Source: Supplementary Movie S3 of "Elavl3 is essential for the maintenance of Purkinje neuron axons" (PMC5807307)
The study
The authors use Elavl3 knockout mice to ask what this protein does in mature neurons. Purkinje cells normally express only Elavl3 among the neuronal Elav-like proteins, so knockout Purkinje cells have none.

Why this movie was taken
It is part of the live-imaging work on mitochondria in axons. Filmed are cultured Elavl3-/- Purkinje cells, chosen because they have apparent axonal swellings, called spheroids. A lentivirus expresses mito-KikGR, a mitochondria-targeted photoconvertible protein, under the Purkinje cell-specific L7 promoter. Green is unconverted mito-KikGR; UV light converts it to red (the converted colour appears to be displayed as magenta here). Mitochondria in the soma were photoconverted before the time lapse. Single panel; no structures are labelled in the frames. The printed clock is hr:min, from 00:00 to 12:38. The methods give one frame every 15 min, but 102 frames over this span suggest about 7.5 min; the interval is unsure. Scale bar 10 µm.

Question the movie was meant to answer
How are the photoconverted and unconverted mitochondria distributed relative to the axonal spheroid, and does this change over time?

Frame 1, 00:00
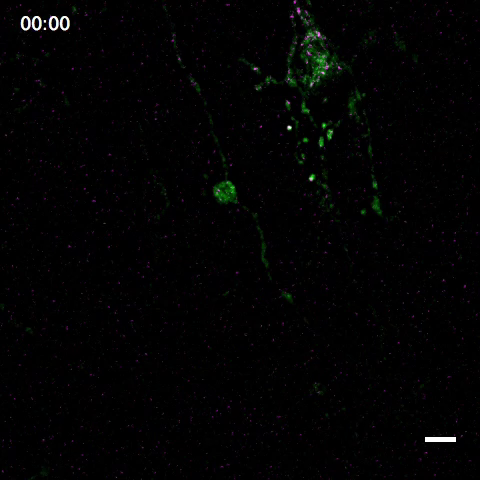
A Purkinje cell sends its mitochondria along microtubules, with kinesins carrying them outward and dynein returning them, while many stay docked to supply ATP and buffer calcium. Neuronal Elav-like proteins regulate RNA splicing and abundance (PMC4798961), so loss of Elavl3 could disturb this traffic indirectly. Photoconversion gives the soma's mitochondria a traceable origin: converted mito-KikGR later found in the spheroid would indicate delivery from the soma, although fusion can also mix the two forms within one mitochondrion.

At the start, the soma holds a dense mitochondrial network around a dimmer centre, probably the nucleus. Converted and unconverted protein are mixed there, so conversion was partial. Short processes near the soma, probably dendrites, contain mitochondrial clusters, some carrying converted protein. A thin axon-like process passes through a round swelling about 7.5 µm across, evidently the spheroid, which is packed with almost entirely unconverted mitochondria. They were therefore probably there before the label was made. The few converted specks inside it are hard to separate from background noise. Sparse converted signal in the process's upper stretch suggests that this is the soma side, but its connection to this soma is not visible. Crowding alone cannot distinguish blocked transit, local docking or failed clearance.

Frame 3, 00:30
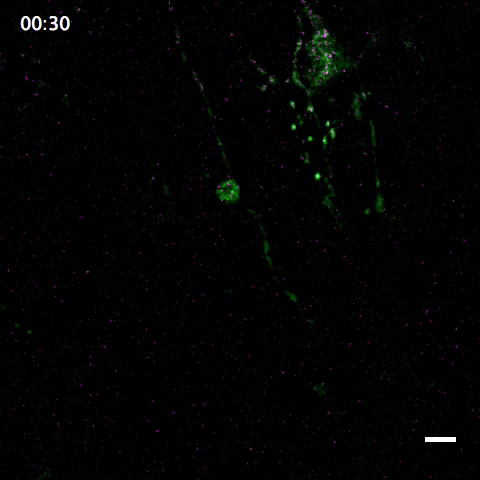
The axon is probably bringing some soma-derived mitochondria toward the spheroid, but the spheroid's population has hardly changed in half an hour. More of the process on its presumed soma side now carries mixed converted and unconverted signal, closer to the swelling than before. Mitochondria in other neurons can travel tens of micrometres between such frames, so this pattern cannot be followed as individual moving organelles.

The spheroid keeps its size and remains packed with unconverted mitochondria, now around a dimmer middle. A few converted specks lie along its soma-facing edge. They could be first arrivals, but comparable background specks make that uncertain. Beyond it, unconverted mitochondria stay in much the same stretches with small changes in shape, as expected of mostly docked organelles, and no clear converted signal has passed through.

Two compact mitochondrial clusters below the soma lose much of their converted signal while staying in place; bleaching, focus or mitochondrial exchange could explain this.

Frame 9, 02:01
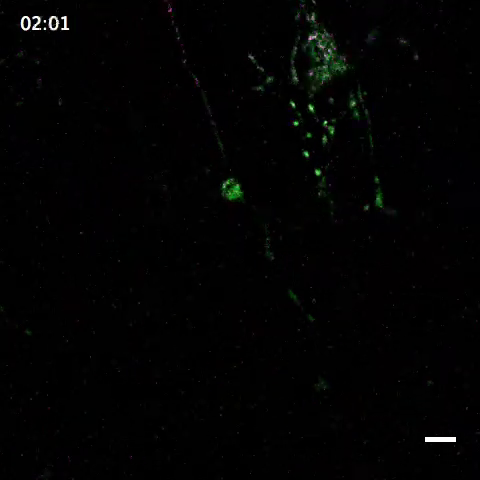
The spheroid is probably gaining a little soma-derived mitochondrial material while keeping most of its older population. From about 01:30, pale patches where converted and unconverted mito-KikGR overlap recur in its soma-facing half. They stand out better than the earlier specks because background noise has fallen. Arriving mitochondria that fuse with residents, or simply lie over them, would give this mixture, but the signal is still weak.

On the presumed soma side, the axon carries a clearer converted component. One converted-bearing patch stays at nearly the same place for about an hour, suggesting docking, while the faint signal around it changes from frame to frame. Beyond the spheroid, the nearest mitochondrial stretch fades, through departure or loss of focus, and the farther one persists unconverted. No clear converted signal emerges there, which fits retention but does not prove a block.

Pale signal comes and goes in the clusters below the soma, so their earlier loss of converted signal was probably fluctuation.

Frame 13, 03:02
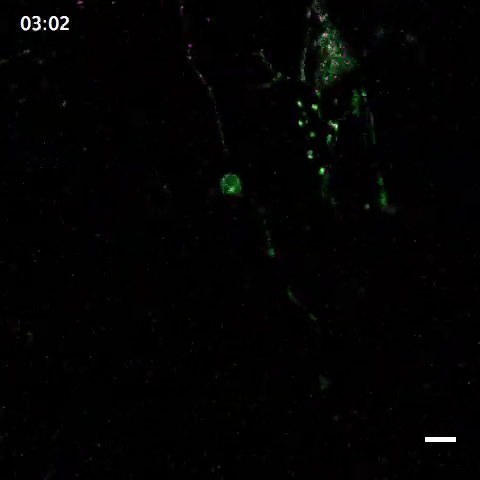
The spheroid is holding the little soma-derived mitochondrial protein it has gained, while most of its older mitochondria stay. Its converted signal as a whole is no stronger than at 02:01. What changes is the pattern: pale mixed signal, first confined to a few patches on the soma-facing side, now outlines more of the rim, and the interior becomes more even, with one pale spot opposite the soma side. Mitochondria may be rearranging toward the periphery, with earlier arrivals fusing with or lying over residents, but a blurred interior and a shift in focus could also give this rim. The swelling does not enlarge.

On the presumed soma side, the axon carries separate converted-bearing patches, the clearest about 35 and 43 µm from the spheroid. The nearer lies roughly where a patch had stayed for about an hour before, which fits a recurrent docking site. Other patches change between frames, fitting intermittent transport and pauses, but the axon itself also bends.

Beyond the spheroid, the nearest mitochondrial stretch regains a compact, mainly unconverted cluster at its far end, so its earlier fading was not lasting loss. Still no clear converted signal emerges there, which continues to favour retention without proving it.

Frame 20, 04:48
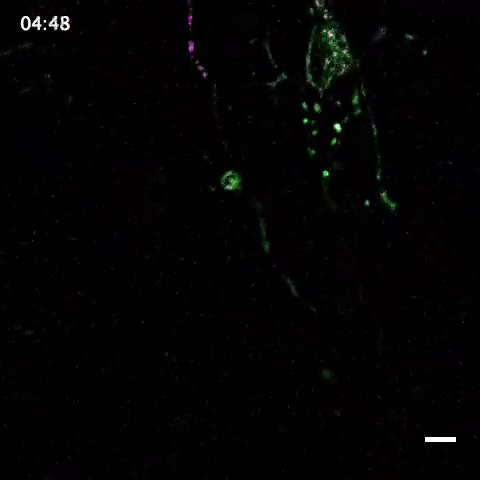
The axon is now probably accumulating strongly converted mitochondria at fixed sites upstream of the spheroid, and the spheroid itself is gaining converted protein. On the presumed soma side, patches about 35 and 43 µm out flicker until about 04:17. By 04:33 a bright string occupies the stretch from there outward, and by 04:48 its patches are stronger. Its spheroid-facing end stays about 35 µm away, where converted signal already lay before, so the string fills in behind a held end more than it advances. Its mitochondria contain little unconverted protein relative to converted. The soma in view is much more mixed, so this axon may belong to another, more fully converted Purkinje cell outside the field.

The batch has not visibly reached the spheroid: the axon between them is faint. Yet the spheroid's converted signal rises by at least 40% from 03:02 while its unconverted signal holds, as sparse arrivals passing between frames would produce. The swelling does not enlarge, but its mitochondria now form a ring of unconverted and pale mixed patches around a dark core. This supports peripheral rearrangement, although the soma's nucleus also becomes clearer, so focus has probably shifted.

Beyond the spheroid, mainly unconverted stretches persist in place, with no distinct converted mitochondria emerging.

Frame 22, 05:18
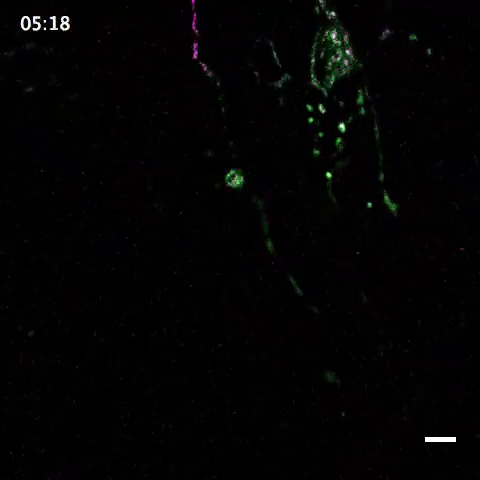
The axon is probably still receiving strongly converted mitochondria from its presumed soma side, but the front of the batch has paused. The separate patches seen at 04:48 and 05:03 become a nearly continuous string by 05:18, while its leading end stays near the bend. Motile mitochondria in other neurons could cover the remaining distance within minutes, so these are probably docked or moving back and forth. The leading patches look paler than those behind, perhaps because arrivals are fusing with or lying beside unconverted residents. The axon from there to the spheroid holds only faint specks.

Within the spheroid, pale mixed patches now occupy much of the formerly dark core, so the ring was not a lasting arrangement. Mitochondria may have shifted inward, or the focal plane may have changed slightly. The swelling does not enlarge, and the largely unconverted stretches beyond it persist with no distinct converted mitochondria, so retention remains plausible. The batch's pause before reaching the spheroid shows that delivery can also be limited upstream of it.

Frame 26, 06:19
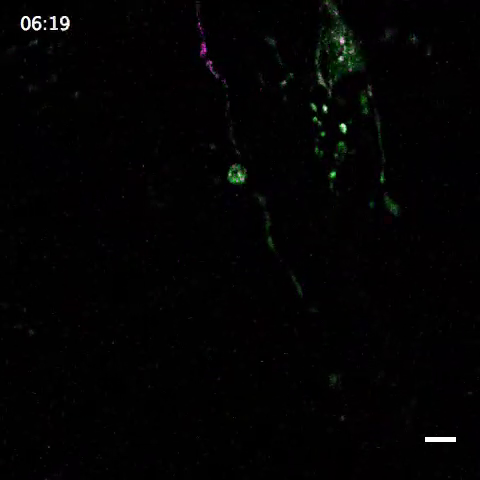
The axon is probably still holding the converted batch near the bend, with some mixed material now reaching the spheroid. Over the hour the batch's leading end gains only about 2 µm, to about 32 µm from the spheroid, while the far stretch behind it dims. Mitochondria in hippocampal neurons average about 0.6 µm/s while moving (PMC2515853), so this is not a motor-driven run; frequent stops, reversals or local docking probably dominate. The axon has also shifted sideways, which could account for such a small displacement.

Ahead of the batch, faint pale patches appear progressively closer to the spheroid and by 06:19 form a thin, broken line to its soma-facing edge. These could be sparse arrivals that have partly fused with residents, or residents coming into focus; the soma's dark centre also blurs, so the focal plane has probably changed.

Within the spheroid, small converted-bearing patches now lie around much of the periphery, but unconverted mitochondria still dominate and it does not enlarge. Beyond it, the mainly unconverted stretches stay put, with no distinct converted signal emerging, so entry without visible exit continues to favour retention.

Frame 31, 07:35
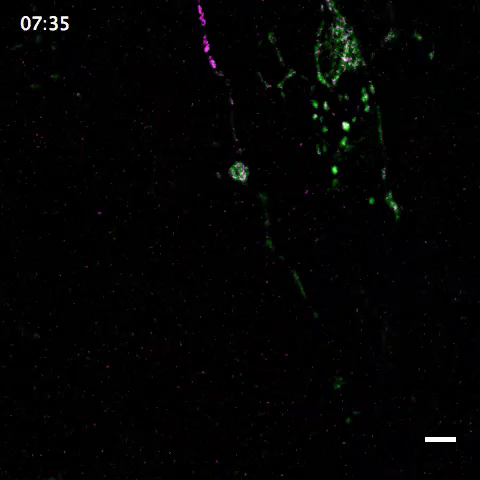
The axon is holding most of the converted batch near the bend while probably letting small amounts of mitochondrial material through to the spheroid. The batch becomes brighter and gathers into separate clumps, but its strongly converted front gains no ground in 75 minutes, shifting only between about 32 and 35 µm from the swelling. Docking or short back-and-forth runs would explain this better than steady transport.

Ahead of the batch, small converted-bearing specks appear at different places, including one at the spheroid's soma-facing edge at 07:19. They could be single mitochondria passing between frames, though similar background specks increase by 07:35.

The spheroid now has more pale mixed patches, especially on one flank. Its converted signal rises by about a third while its unconverted signal stays level, consistent with slow entry and mixing. The soma's network also sharpens, so better focus may contribute. The spheroid does not enlarge and unconverted mitochondria persist. Beyond it, the nearest stretch dims while the farther one remains unconverted, with no distinct converted signal emerging.

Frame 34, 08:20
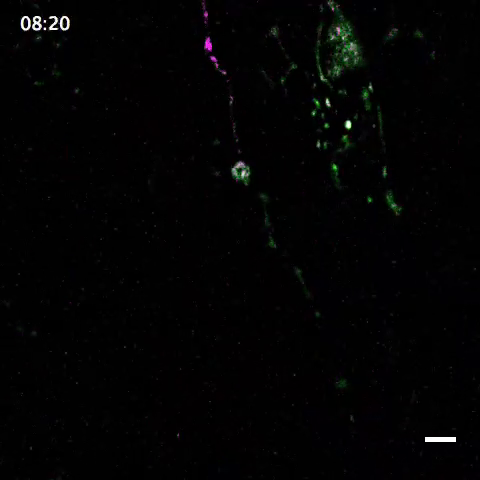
The axon is probably feeding converted mitochondrial protein into the spheroid in small amounts, where it mixes with the older population. Pale overlap of converted and unconverted mito-KikGR now covers most of the swelling's ring-like network, leaving the clearest unconverted signal on the side away from the batch, where the swelling draws out slightly toward the onward axon. Fusion with residents would produce this, as would close packing of separate organelles. Clusters below the soma also look paler, so a change in channel balance may exaggerate the gain.

The batch's front moves about 3 µm by 08:05, but only back to where it stood at 07:19, so this is local movement and not an advance. The mitochondria behind it thin out and gather into one large clump. Ahead, a mixed patch stays in place about 22 µm from the spheroid for 45 minutes, suggesting docking, and the fine converted trail to the spheroid stands out as background specks decline, so these are probably real mitochondria.

The swelling does not enlarge. Beyond it, the nearest stretch carries a faint greyish tint, too weak to count as exit of soma-derived mitochondria.

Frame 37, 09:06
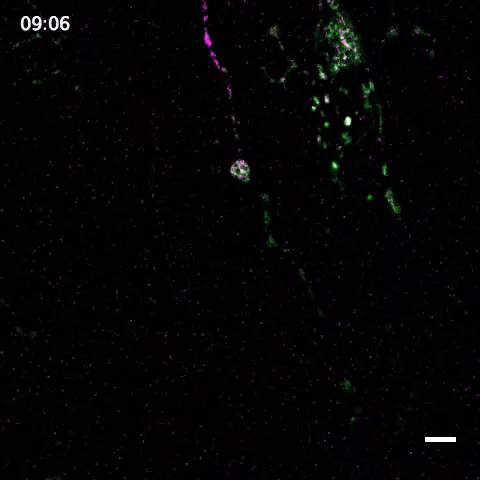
The axon is now probably releasing part of the converted batch past the bend where its front had stalled. At 08:35 the stretch just beyond the bend is nearly empty, and the mixed patch that had seemed docked there has faded. By 08:50 strongly converted mitochondria extend into this stretch, and a distinct elongated group remains there at 09:06, about 20 µm from the spheroid's edge. This advance of roughly 10 µm within 15 minutes, followed by little progress, fits stop-and-go transport. The large clump remains behind as a string of smaller patches.

Nearer the spheroid, small converted-bearing patches recur. Within it, converted spots appear among pale mixed and unconverted mitochondria by 08:35, when background is low, so some gain is credible; rising noise makes the 09:06 picture less certain. Separate spots suggest that some arrivals have not fully fused with residents. The spheroid does not enlarge, and the stretches beyond remain mainly unconverted. Any converted signal there is barely above the noise, so exit is still not established.

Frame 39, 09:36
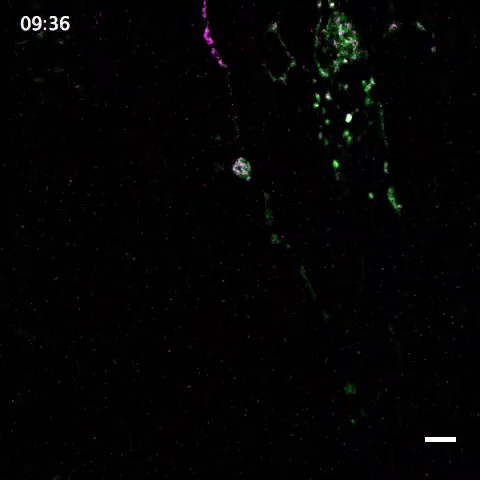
The axon does not keep the group of converted mitochondria that had passed the bend. By 09:21 only a small spot remains there, and by 09:36 just a faint, pale, broken trail leads to the spheroid, while the strongly converted batch again ends at the bend. The group may have moved on into the spheroid, run back into the batch, or left the focal plane; with 15 minutes between frames, its fate is unresolved. The 09:06 advance was therefore only a brief excursion, and the bend still acts as a holding site.

Within the spheroid, mixed patches and small converted spots persist through the ring-like network although background noise is now low, so converted protein has probably accumulated there. Its size still holds.

Beyond it, mainly unconverted mitochondria stay in place, but a weak mixed patch recurs at the far end of the nearest stretch in all three frames. It could mark slight passage of converted protein, though it is too faint to establish exit.

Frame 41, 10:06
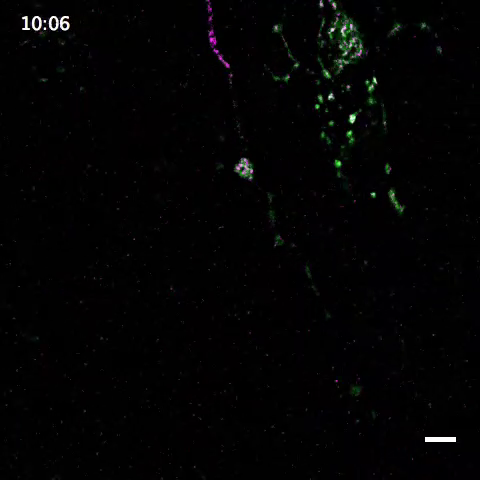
The axon continues to hold most of the converted batch at the bend, with only a sparse supply visible ahead of it. By 10:06 the clumps there have spread into a more continuous string, but its front gains no ground once the drift of the whole field is discounted. A small converted spot sits about 3 µm past the front in both new frames. It may be a docked mitochondrion, or different ones pausing at the same place. From there the faint, mixed trail still reaches toward the spheroid, with no second group like the one seen at 09:06.

Within the spheroid, converted spots stand out more sharply among unconverted and mixed mitochondria by 10:06. The pattern differs from the paler ring at 09:51, so the mitochondria may be shifting or only partly fused, though focus could contribute. It does not enlarge, arguing against large net gain.

Beyond it, mitochondria remain mainly unconverted and in place. The weak mixed signal on the nearest stretch persists and now stands several-fold above the empty field, so a trace of soma-derived protein has probably passed. It remains small beside the spheroid's share.

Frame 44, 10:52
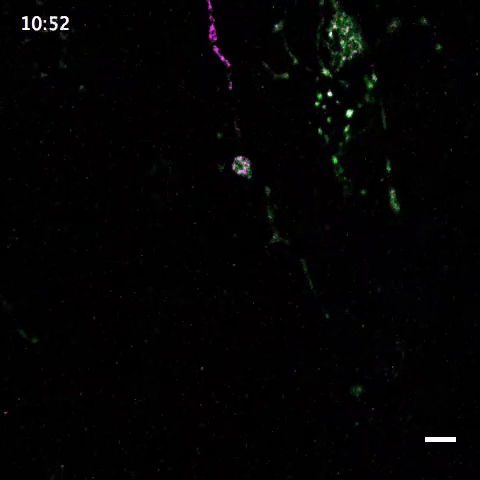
The axon is probably sending another small, intermittent supply of converted mitochondria toward the spheroid. A converted spot lies about 11 µm past the batch's front at 10:21. By 10:37 the front thins and a broken line of mixed patches reaches to within about 10 µm of the swelling, its strongest stretch nearest the spheroid. By 10:52 most of that line has gone, the front is dense again, and one converted patch sits about 6 µm beyond it. This fits short runs and pauses, but the missing patches could have entered the spheroid, turned back or left focus.

Within the spheroid, converted and mixed patches become more prominent among the unconverted mitochondria. The soma looks less converted by 10:52, so a global shift in channel balance does not easily explain this, which strengthens the case for local accumulation and partial mixing. The unconverted signal holds and the swelling does not enlarge, so exchange or modest gain is likelier than a large influx.

Beyond it, mitochondria remain mainly unconverted. Weak converted signal stays along the nearest stretch in each frame, so slight passage continues to look likely, while the far larger store in the spheroid still favours retention.

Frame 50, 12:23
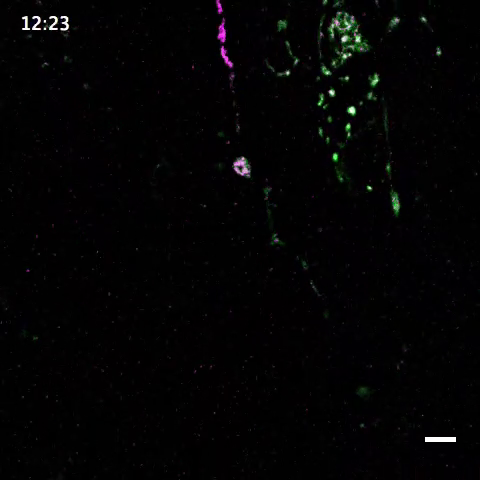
The spheroid has now probably accumulated enough soma-derived protein to change its overall make-up. Converted and mixed mito-KikGR covers most of its network by 11:37 and remains so through 12:23. The unconverted signal has not fallen: it stays as strong as before throughout the network, centre included, and merely looks paler where converted protein overlies it. Clusters below the soma stay mainly unconverted, so a channel shift alone does not explain this. Converted protein has therefore been added to the residents, most simply by fusion, and wholesale replacement or bleaching is unlikely. The swelling does not enlarge, so the network may be packing more densely. It again forms a ring around a dark core, perhaps crowded to the periphery by other contents, though focus may contribute.

The axon still holds the dense batch at the bend, while a sparse, changing beaded trail reaches toward the spheroid, clearest at 11:07 and 12:08. Slow, repeated delivery fits better than one large influx.

Beyond the spheroid, converted-bearing specks dot the nearest stretch, most strongly at 11:52 and 12:23, but stay few and weak. Slight passage is likely, yet the contrast with the filled spheroid favours retention over a complete block.

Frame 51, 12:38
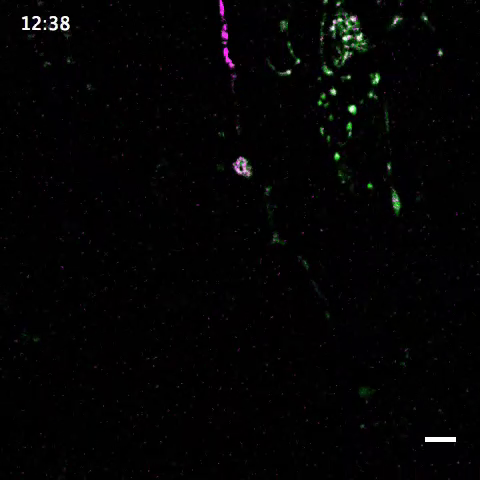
The spheroid keeps its mixed mitochondrial population in these last 15 minutes, with no clear new delivery or exit. Converted mito-KikGR fills the ring around its dark core, and unconverted protein lies through the same network, not just at its margin. The strongly converted batch still ends at the bend about 30 µm away, with only faint specks between them. Clusters below the soma stay mostly unconverted, which makes a field-wide channel shift a poor explanation for the spheroid's change.

Over the whole movie, the spheroid went from almost entirely unconverted to about evenly mixed. Its unconverted signal held steady while converted signal was added, and its width shrank slightly, from about 7.5 to 6.5 µm. It probably received soma-derived protein slowly and fused it with residents; accidental conversion of residents would have used up unconverted protein. Unconverted protein newly arriving could hide some turnover. Beyond it, mitochondria remain mainly unconverted, with weak converted signal rising late. This favours entry with poor onward passage, though not a complete block. Without a wild-type axon for comparison, the movie cannot show that losing Elavl3 causes this retention.

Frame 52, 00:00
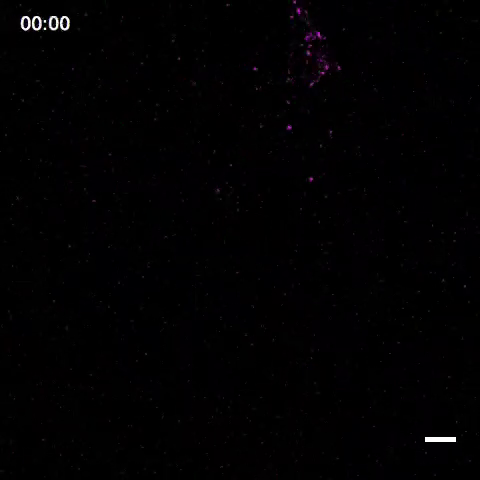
The Purkinje cells have not lost their mitochondria: the printed clock has returned to 00:00, so this is a restart and not a later state. Unconverted mito-KikGR is almost absent everywhere, including stretches where it persisted all through the movie, so this view probably shows mainly the converted signal, perhaps as a separate channel.

Read that way, it gives a baseline for the label. Converted protein lies mostly in the soma, around its dark, probably nuclear, centre, with a few clusters in nearby processes. Where the spheroid should be, judged from its offset to the soma, there are only faint specks, and the strongly converted batch is not yet in the axon. This supports the earlier inference that the spheroid gained converted protein later. The image is dim, though, so weak early label could be missed, and its brightness should not be compared directly with 12:38.

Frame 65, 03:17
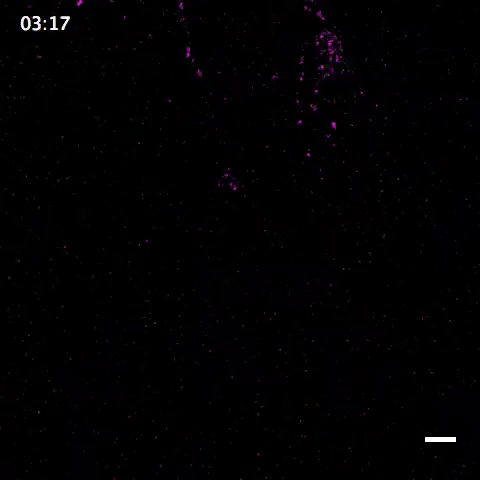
The spheroid is probably acquiring converted mitochondrial protein within the first three hours, now easier to judge without the unconverted signal. Its faint specks through 01:00 are weak but already several-fold denser than in the empty field, so a little converted protein, or some bleed-through from the dense unconverted mitochondria, was there early. Separate converted spots stand out from 01:46 and form a loose cluster by 02:46 that persists at 03:17. This supports the earlier inference of early entry.

The axon on its presumed soma side fills over the same period: a spot sits about 35 µm from the spheroid between 01:00 and 01:30, a faint line is visible by 02:16, and strong patches by 02:46. By 03:17 their front still lies about 35 µm from the spheroid, with only specks between, so mitochondria come to rest at this place well before the bright string of 04:33. Sparse mitochondria travelling ahead, perhaps crossing between frames, could supply the spheroid.

Clusters below the soma also gain signal, consistent with export into other processes, though improved focus could contribute. No clear converted signal appears beyond the spheroid. The restart also suggests two 51-frame passes, which fits the stated 15-minute interval.

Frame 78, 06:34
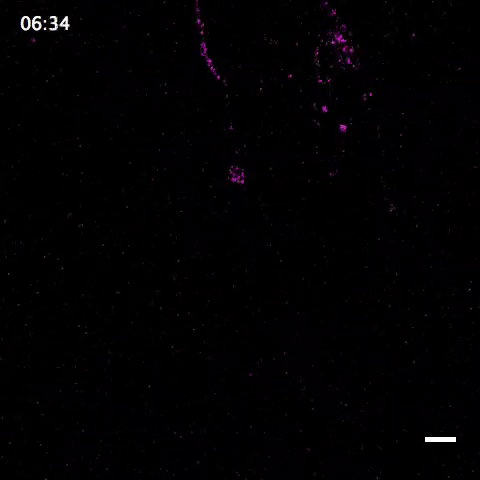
The spheroid is steadily accumulating converted mito-KikGR, well before the dense batch in the axon gets near it. The loose cluster at 03:17 flickers and looks ring-like around 04:17, then becomes compact and brighter by 05:33. At 06:34 it is a dense group of distinct spots filling the swelling. Accidental conversion of residents by the imaging light is another possible source, but mitochondria beyond the spheroid should then convert too. Only a faint, distant row of specks appears on that side, barely above background, so delivery from the soma side remains likelier.

The axon's upstream batch fills from scattered patches into a nearly continuous string, mostly after 04:17, yet its front gains only about 5 µm and still stops near the bend, roughly 30 µm short. A small spot about halfway to the spheroid at 06:34 could be a mitochondrion in transit. Sparse carriers leaving a largely docked reservoir would explain both slow filling and the stalled front. Clusters below the soma also brighten, so export is not confined to this axon.

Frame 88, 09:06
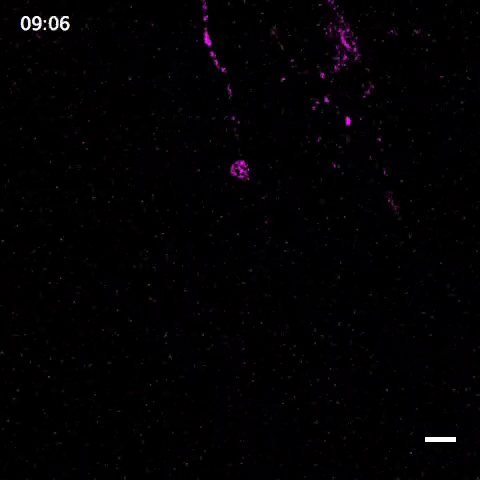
The spheroid keeps accumulating converted mito-KikGR, its signal rising by about 70% between 06:34 and 09:06 even after allowing for a noisier last frame, and plausible carriers now appear at its entrance. At 07:19 a distinct spot sits about 3 µm before its soma-facing edge, and by 07:50 two line up just outside. This makes the edge speck noted earlier likelier to be a real mitochondrion. The spheroid then changes from separate spots to a brighter ring at 08:20 and a dense network by 09:06. Its gain persists while the soma's signal fluctuates, so focus alone is a poor explanation. Individual entries are still not resolved.

The axon keeps its bright reservoir at the bend, while signal ahead changes position between frames and a group lies past the bend at 09:06. This fits sparse, stop-and-go supply into a site where mitochondria or their protein are retained. Beyond the spheroid, the faint distal row at 06:34 does not persist, but weak specks become somewhat denser along the axon's course than beside it toward 09:06, so slight passage is possible. A cluster below the soma also brightens, and a separate process gains weak signal.

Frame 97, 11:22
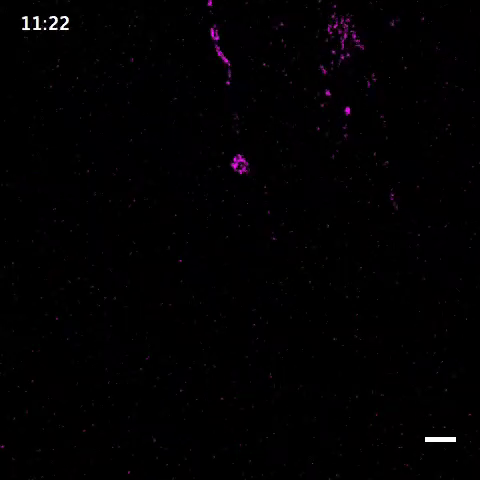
The spheroid is keeping its soma-derived mitochondrial protein and still adding to it, while the axon supplies it in brief episodes. Converted mito-KikGR stays dense throughout and gains about a quarter from 09:21 to 11:22, although the soma dims and brightens independently. Its network often opens around a dark core, briefly fills at 10:37, then forms a ring again by 10:52. Mitochondria may be shifting around other contents, but small focus changes could do the same. By 09:36 a small converted tail extends from its far margin, where onward passage would begin.

The group past the bend at 09:06 is nearly gone by 09:21, with no obvious jump in the spheroid. At 10:37 a broken converted line spans much of the gap, then mostly clears by 10:52, supporting intermittent transit. By 11:22 a thin extension ends in a spot about 6 µm past the dense reservoir, whose front has not advanced and whose upstream part now has a gap.

Beyond the spheroid, weak specks lie along the axon's course, and one recurs about 25 µm out at 10:06, 10:52 and 11:22. Repetition at one place makes noise less likely, so slight leakage is credible. No comparable store forms there, so retention still fits best.

